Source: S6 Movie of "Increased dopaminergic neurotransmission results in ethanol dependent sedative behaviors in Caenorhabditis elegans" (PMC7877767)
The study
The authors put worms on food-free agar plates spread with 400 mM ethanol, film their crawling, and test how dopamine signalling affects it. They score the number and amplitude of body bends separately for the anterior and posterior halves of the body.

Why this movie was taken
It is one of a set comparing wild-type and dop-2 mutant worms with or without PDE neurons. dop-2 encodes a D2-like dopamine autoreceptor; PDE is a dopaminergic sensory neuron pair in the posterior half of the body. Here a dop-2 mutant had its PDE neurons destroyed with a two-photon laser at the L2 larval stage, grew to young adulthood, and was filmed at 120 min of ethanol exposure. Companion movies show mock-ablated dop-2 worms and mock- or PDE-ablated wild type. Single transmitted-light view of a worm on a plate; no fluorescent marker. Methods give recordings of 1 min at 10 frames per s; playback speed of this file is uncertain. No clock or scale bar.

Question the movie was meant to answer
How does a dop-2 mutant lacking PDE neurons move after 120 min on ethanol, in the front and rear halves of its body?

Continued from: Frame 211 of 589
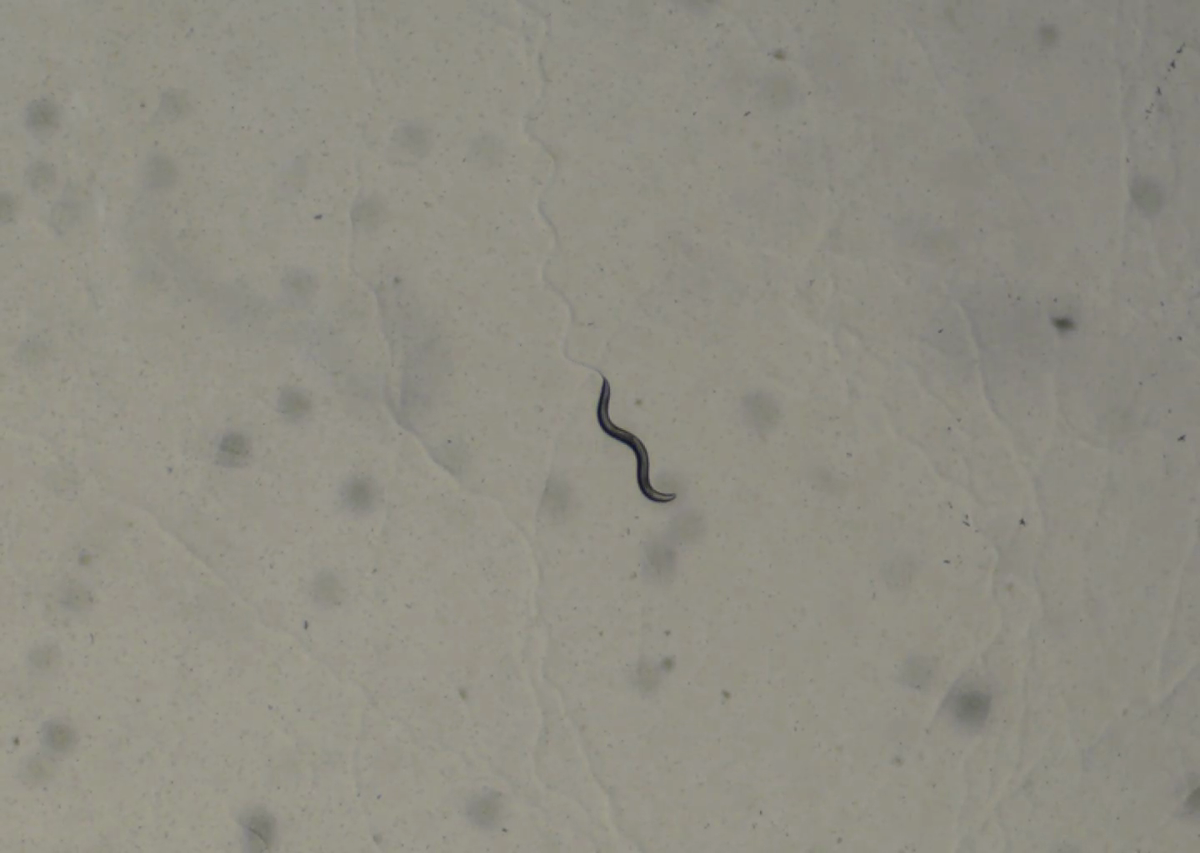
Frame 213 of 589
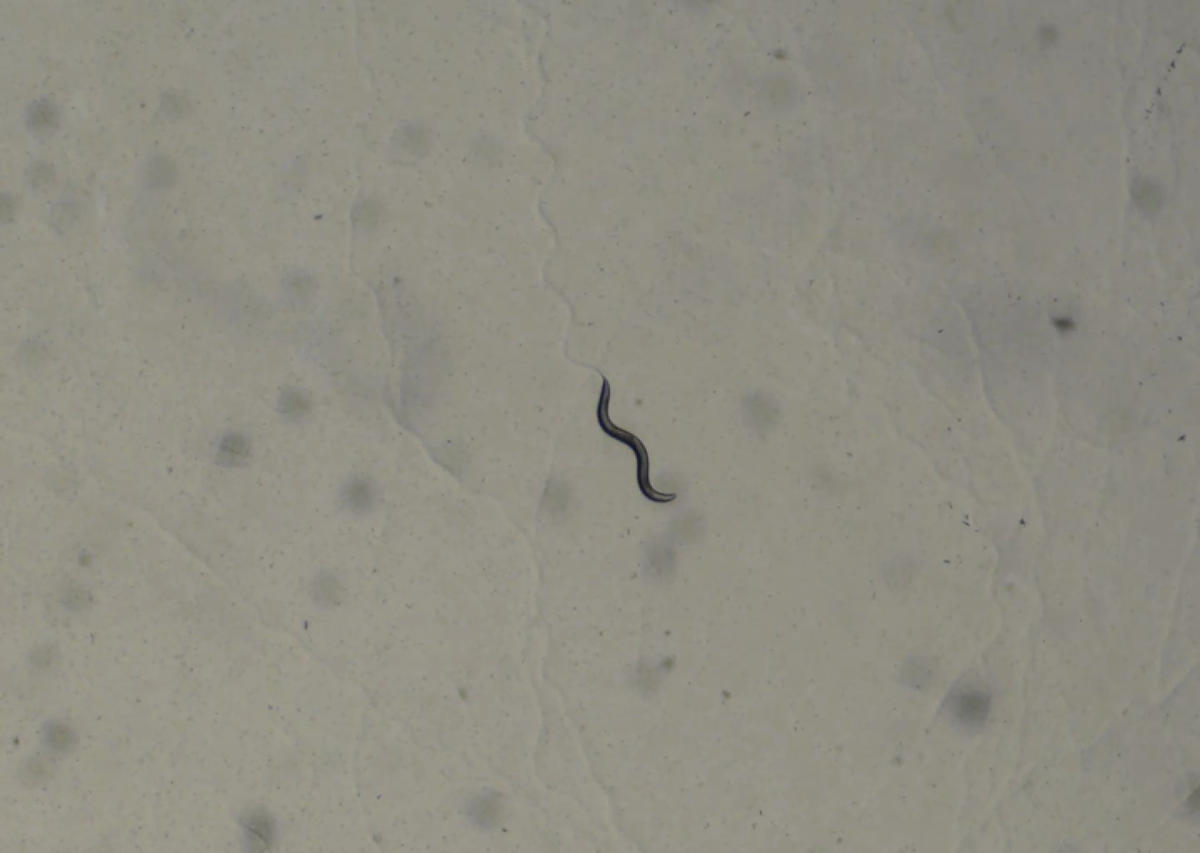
The system shows no new moment here. These frames repeat a single camera image, so the unchanged head hook, bends and tail position say nothing about whether the worm was crawling or paused. The stillness belongs to the file, not to the animal.

The posture itself remains informative: the head is hooked to one side, and alternating bends still run through the front and rear halves. The rear half is neither straight nor slack, which again gives no sign of a posterior-specific fault from losing PDE. Whether forward drive is really weakening needs a longer interval.

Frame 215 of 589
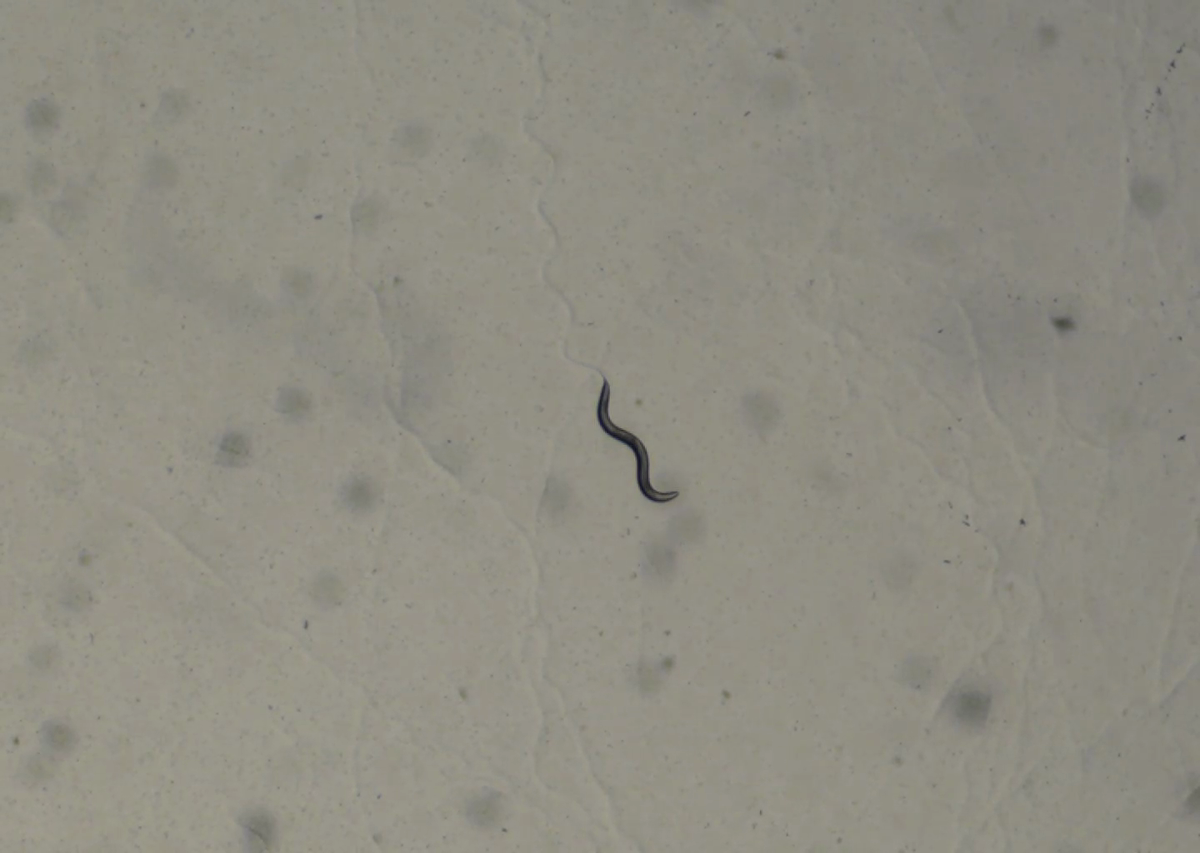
The worm is still crawling forward. The head tip edges onward by about 2% of body length, keeping its deep hook and curling slightly further, while the tail tip slips a similar distance along its groove. Neck muscle on the shortened side is probably still contracting, with no sign yet that the head circuit has switched sides.

The bends behind the head keep their shape and place on the agar. Head and tail move together, so forward drive still reaches the rear half without PDE. Only one new camera image separates these frames, about 0.1 s at 10 images per s. The step fits the earlier, faster pace, but a single step near the measurement limit cannot show that the worm has regained speed, nor say anything new about bend depth in either half.

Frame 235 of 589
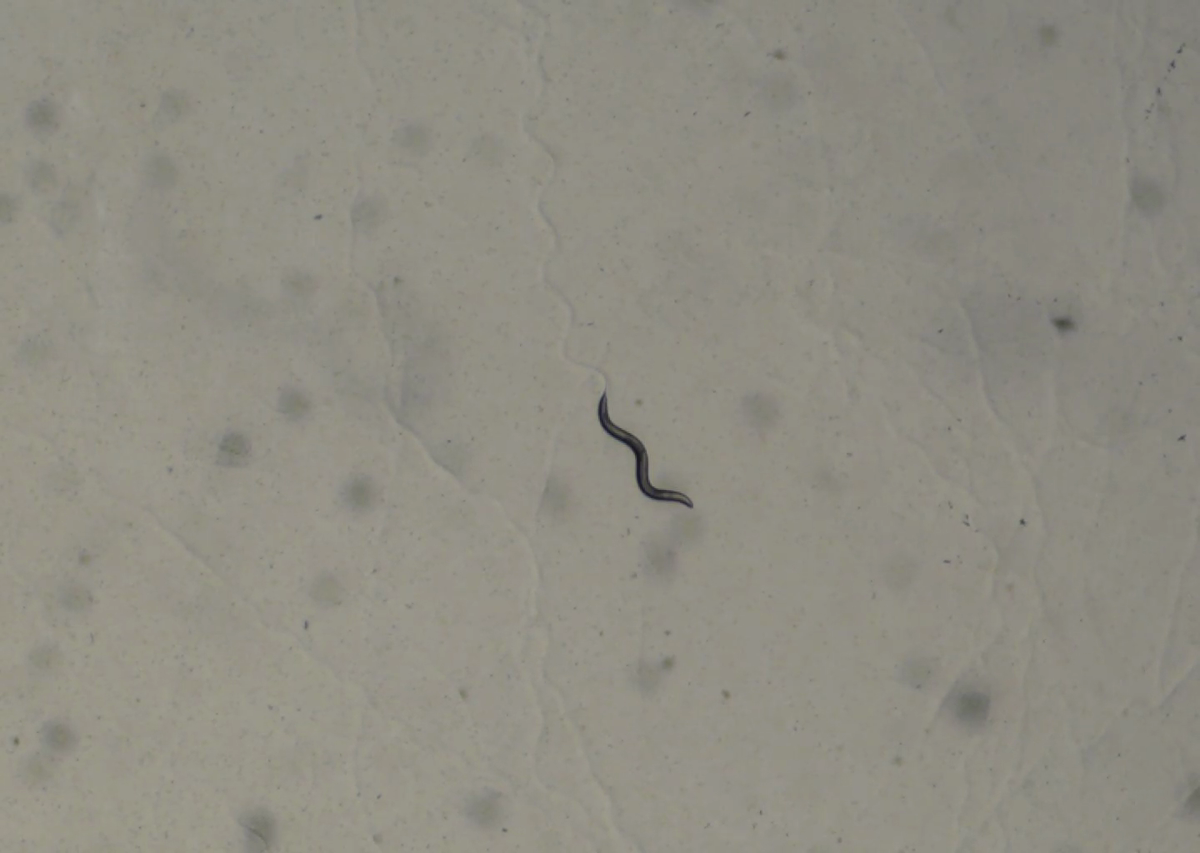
The head motor circuit now switches sides. The hooked tip first unbends, becomes nearly straight about midway, then begins curling the other way. The neck muscle that held the hook is probably relaxing as the opposite side contracts. As with the earlier hook, this one gives way to the opposite swing, so it looks like part of the normal crawling cycle rather than the start of a sustained turn.

The worm keeps moving forward throughout, which rules out a lasting stop. The bend made by the hook stays nearly fixed on the agar and now lies farther behind the tip, while the tail slips along its last curve. The rear half is therefore still carrying the wave without PDE.

The body slides forward by about 8% of its length in 0.7 s at 10 camera images per s, roughly three-fifths of the pace in the earlier half-cycles. Forward drive is lower in the whole body; ethanol or ordinary fluctuation would look the same.

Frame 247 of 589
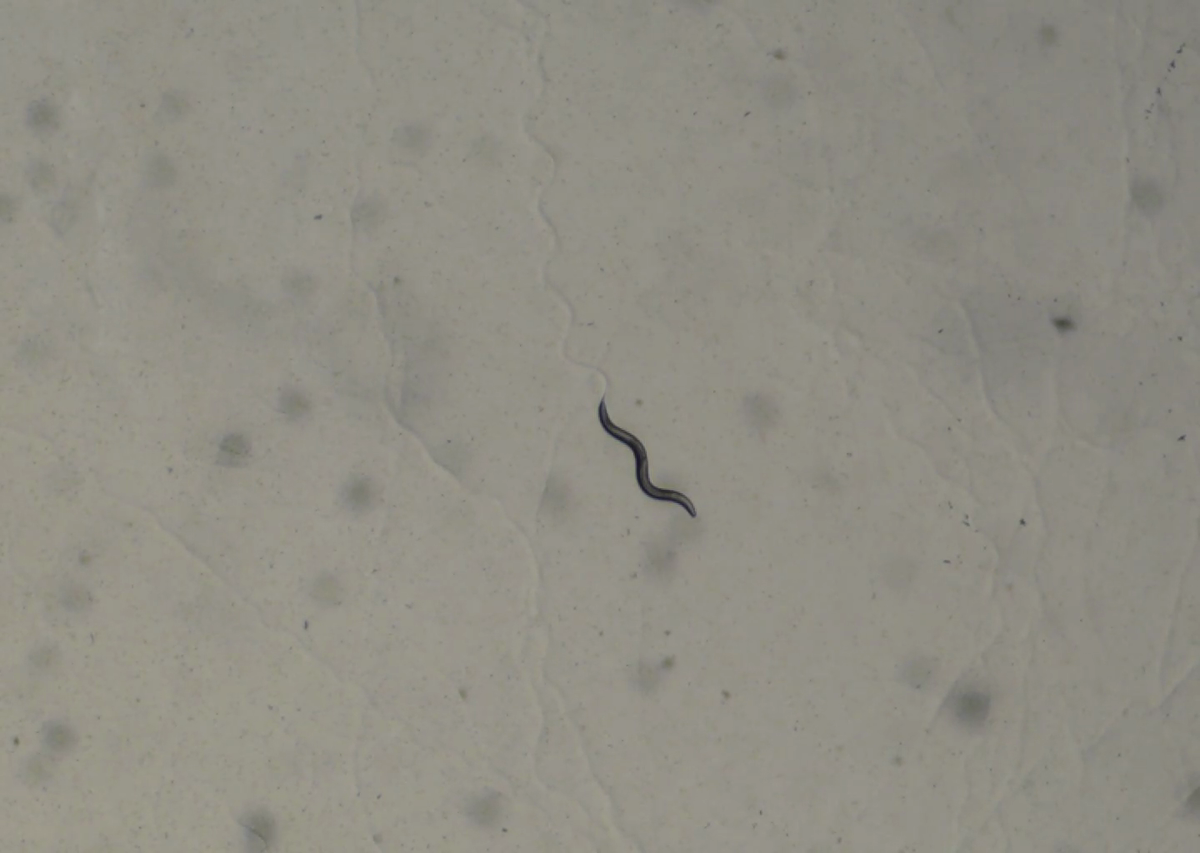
The head circuit carries through the switch it had just made: the newly active side of the neck probably keeps shortening, so the head tip curls steadily further in its new direction and the young bend behind it deepens. This gives more support to reading the earlier hook as one half of an ordinary crawling swing.

The worm goes on crawling forward without a visible pause. Head and tail each advance by about 4–6% of body length, while the bends between them hold their places on the agar and the tail withdraws along its groove. The rear half therefore still follows the front without PDE, although this step is too short to compare bend depth.

This takes about 0.4 s at 10 camera images per s, at or slightly below the reduced pace of the preceding interval. The worm has not regained its earlier speed, but it has not stopped either; the cause, whether ethanol or normal variation, remains open.

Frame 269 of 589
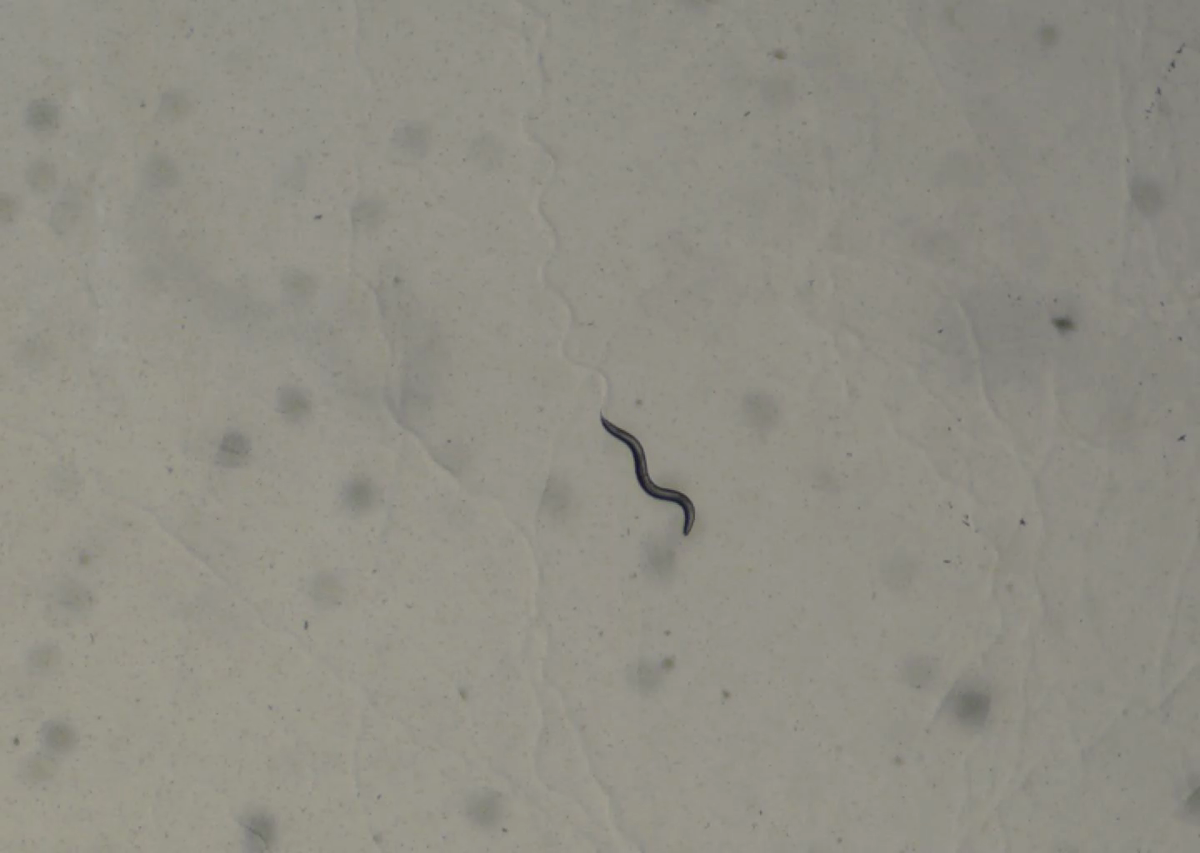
The head circuit completes the swing it had begun, and the neck now forms a deep hook opposite to the previous one, as an ordinary alternating rhythm would produce. The curl does not build evenly: the tip bends, eases slightly outward about midway, then bends further. This may be a small nose-scanning movement superimposed on the crawling wave, since head muscles are controlled more finely than body muscles, but it happened only once and is slight.

Head and tail each advance by about one-tenth of body length, so the worm keeps the reduced pace seen since the previous hook. The tail leaves its last curve behind in the agar and straightens, so the rear half still passes bends out without PDE.

The curves in the rear half now look gentler than those in front. Because a strong bend was carried through the rear earlier, this is more likely a shallow part of the wave than posterior weakness. The deep bend now just ahead of midbody will test that as it moves tailward.

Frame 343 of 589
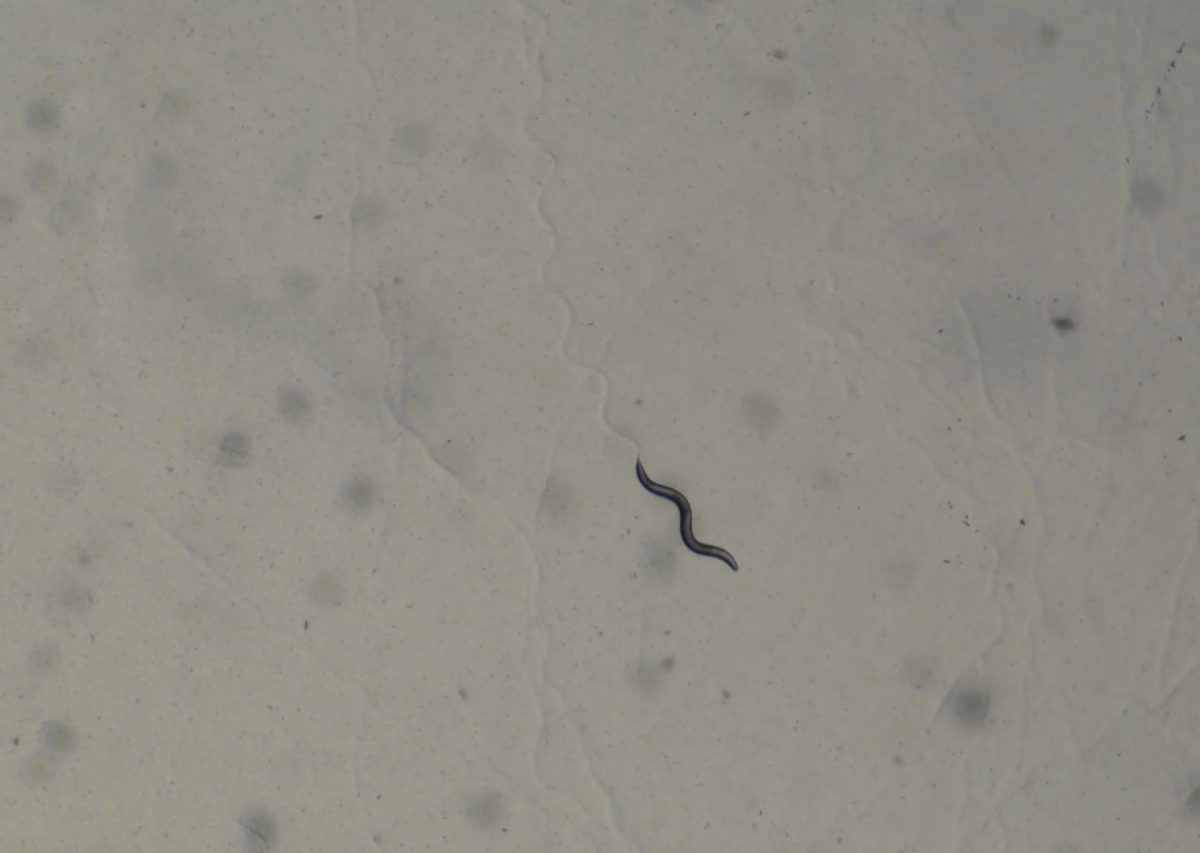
The worm carries its body wave through a little over another half cycle while crawling steadily forward, and the bend set as a test for the rear half passes it. The bend just ahead of midbody has now reached the tail region with its curve still clear, and the former neck hook lies just behind midbody, still strongly bent. Both stay nearly fixed on the agar. The gentler rear curves before were therefore probably a shallow part of the wave, not posterior weakness after PDE loss.

The head circuit switches sides: the neck unhooks, straightens and curls the opposite way. The curl again builds, eases and builds before the tip turns back. This repeat makes a small head movement superimposed on the crawling wave more likely than a one-off twitch.

Head and tail each advance by about a third of body length. For most of this interval the pace is about two-thirds of the early one, and same-side head swings are about 3.6 s apart at 10 camera images per s, against 2.8 s before. Only at the end does the worm speed up again. The whole rhythm has slowed modestly and together; ethanol or ordinary fluctuation could explain it.

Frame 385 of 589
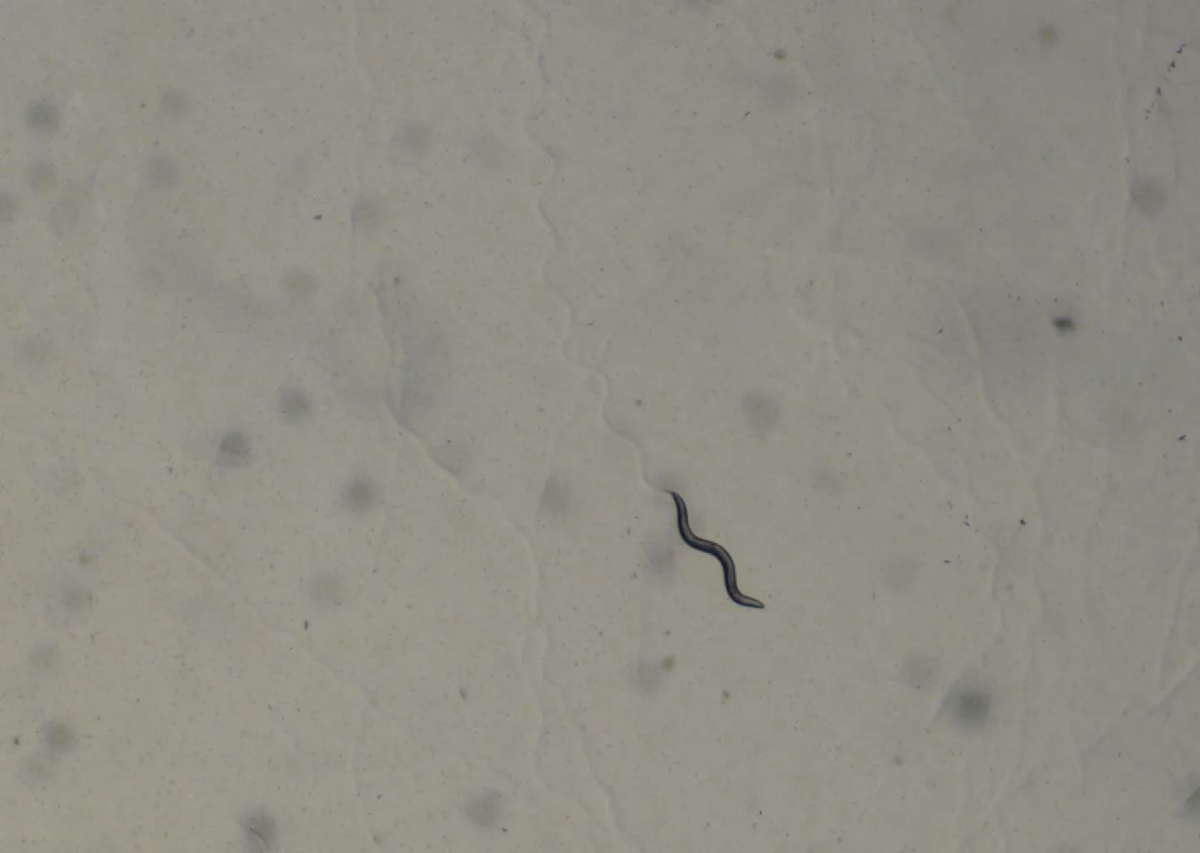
The worm regains its earlier pace and passes slightly more than half a bend cycle tailward, still crawling forward without a pause. The head completes its swing to one side, straightens, then curls into a hook on the other side, adding one new bend in the neck. Neck motor circuits have probably switched contraction between opposing muscles again. The tip opens slightly at the end, too little to tell a small head movement from the body sliding into the hook.

The strong bend that lay just behind midbody has now been carried to the tail tip, which is rounding it. The bend from the front half has taken its place as the main rear bend, a little shallower than before but clear. Both stay nearly fixed on the agar, and the oldest curve is left behind as a groove. The posterior thus again passes on front-made bends without PDE.

Head and tail both gain just under a third of body length in about 1.4 s at 10 camera images per s, with a cycle of about 2.3 s. The recent slowing therefore looks more like reversible fluctuation in whole-body drive than progressive ethanol depression.

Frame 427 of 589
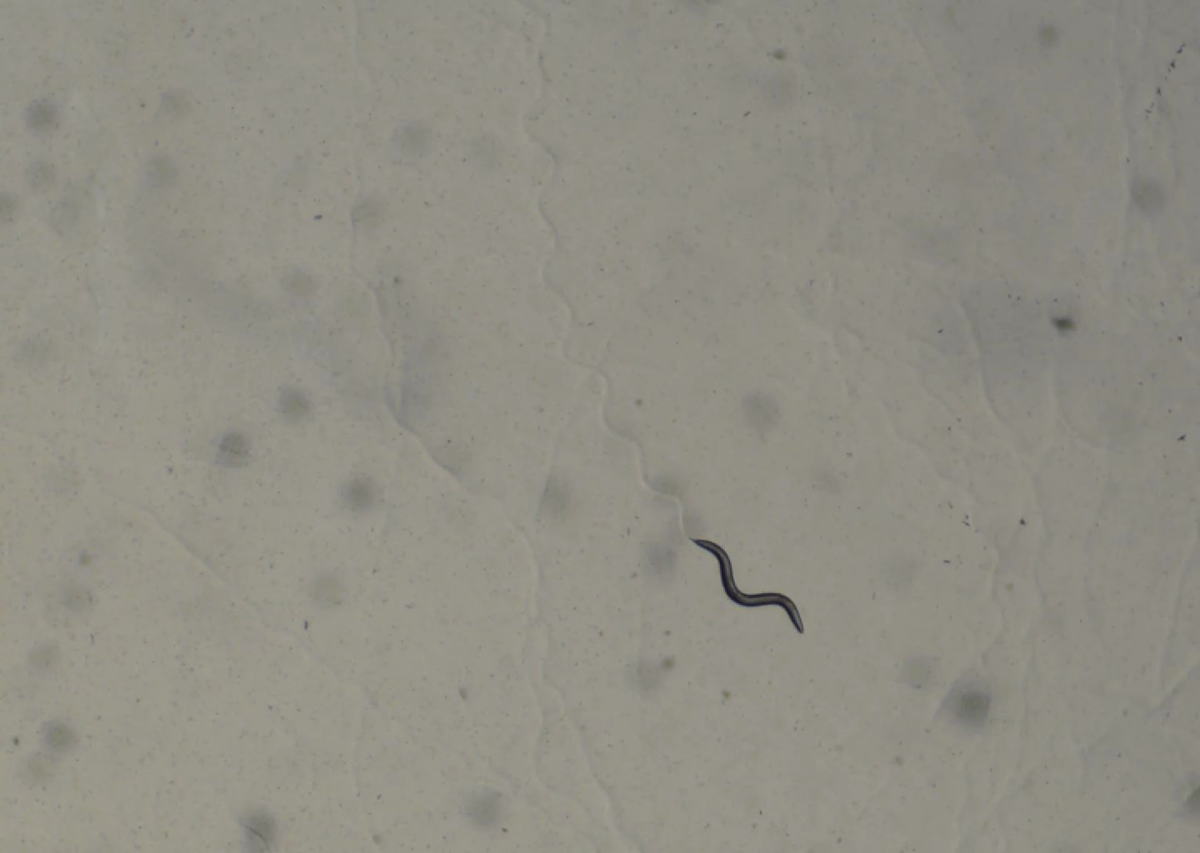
The worm advances by about another half bend cycle of forward crawling, with the head and tail each gaining roughly a third of body length. The neck hook first deepens as the head curls further the same way. The head circuit then switches sides, and the tip bends sharply the other way within about 0.6 s at 10 camera images per s, faster than the bends travel along the body. By the end this hook has opened slightly, either an early return swing or another small head movement on top of the wave.

The bend made by the former hook now lies near midbody, deep and nearly fixed on the agar. The former midbody bend has reached the rear and remains clear as the tail withdraws along its groove, so motor circuits there still pass the wave on without PDE.

The pace is as high as at any point so far, about 0.24 body lengths per s, with a cycle of about 2.0–2.5 s. That supports reading the earlier slowing as reversible fluctuation rather than progressive ethanol depression.

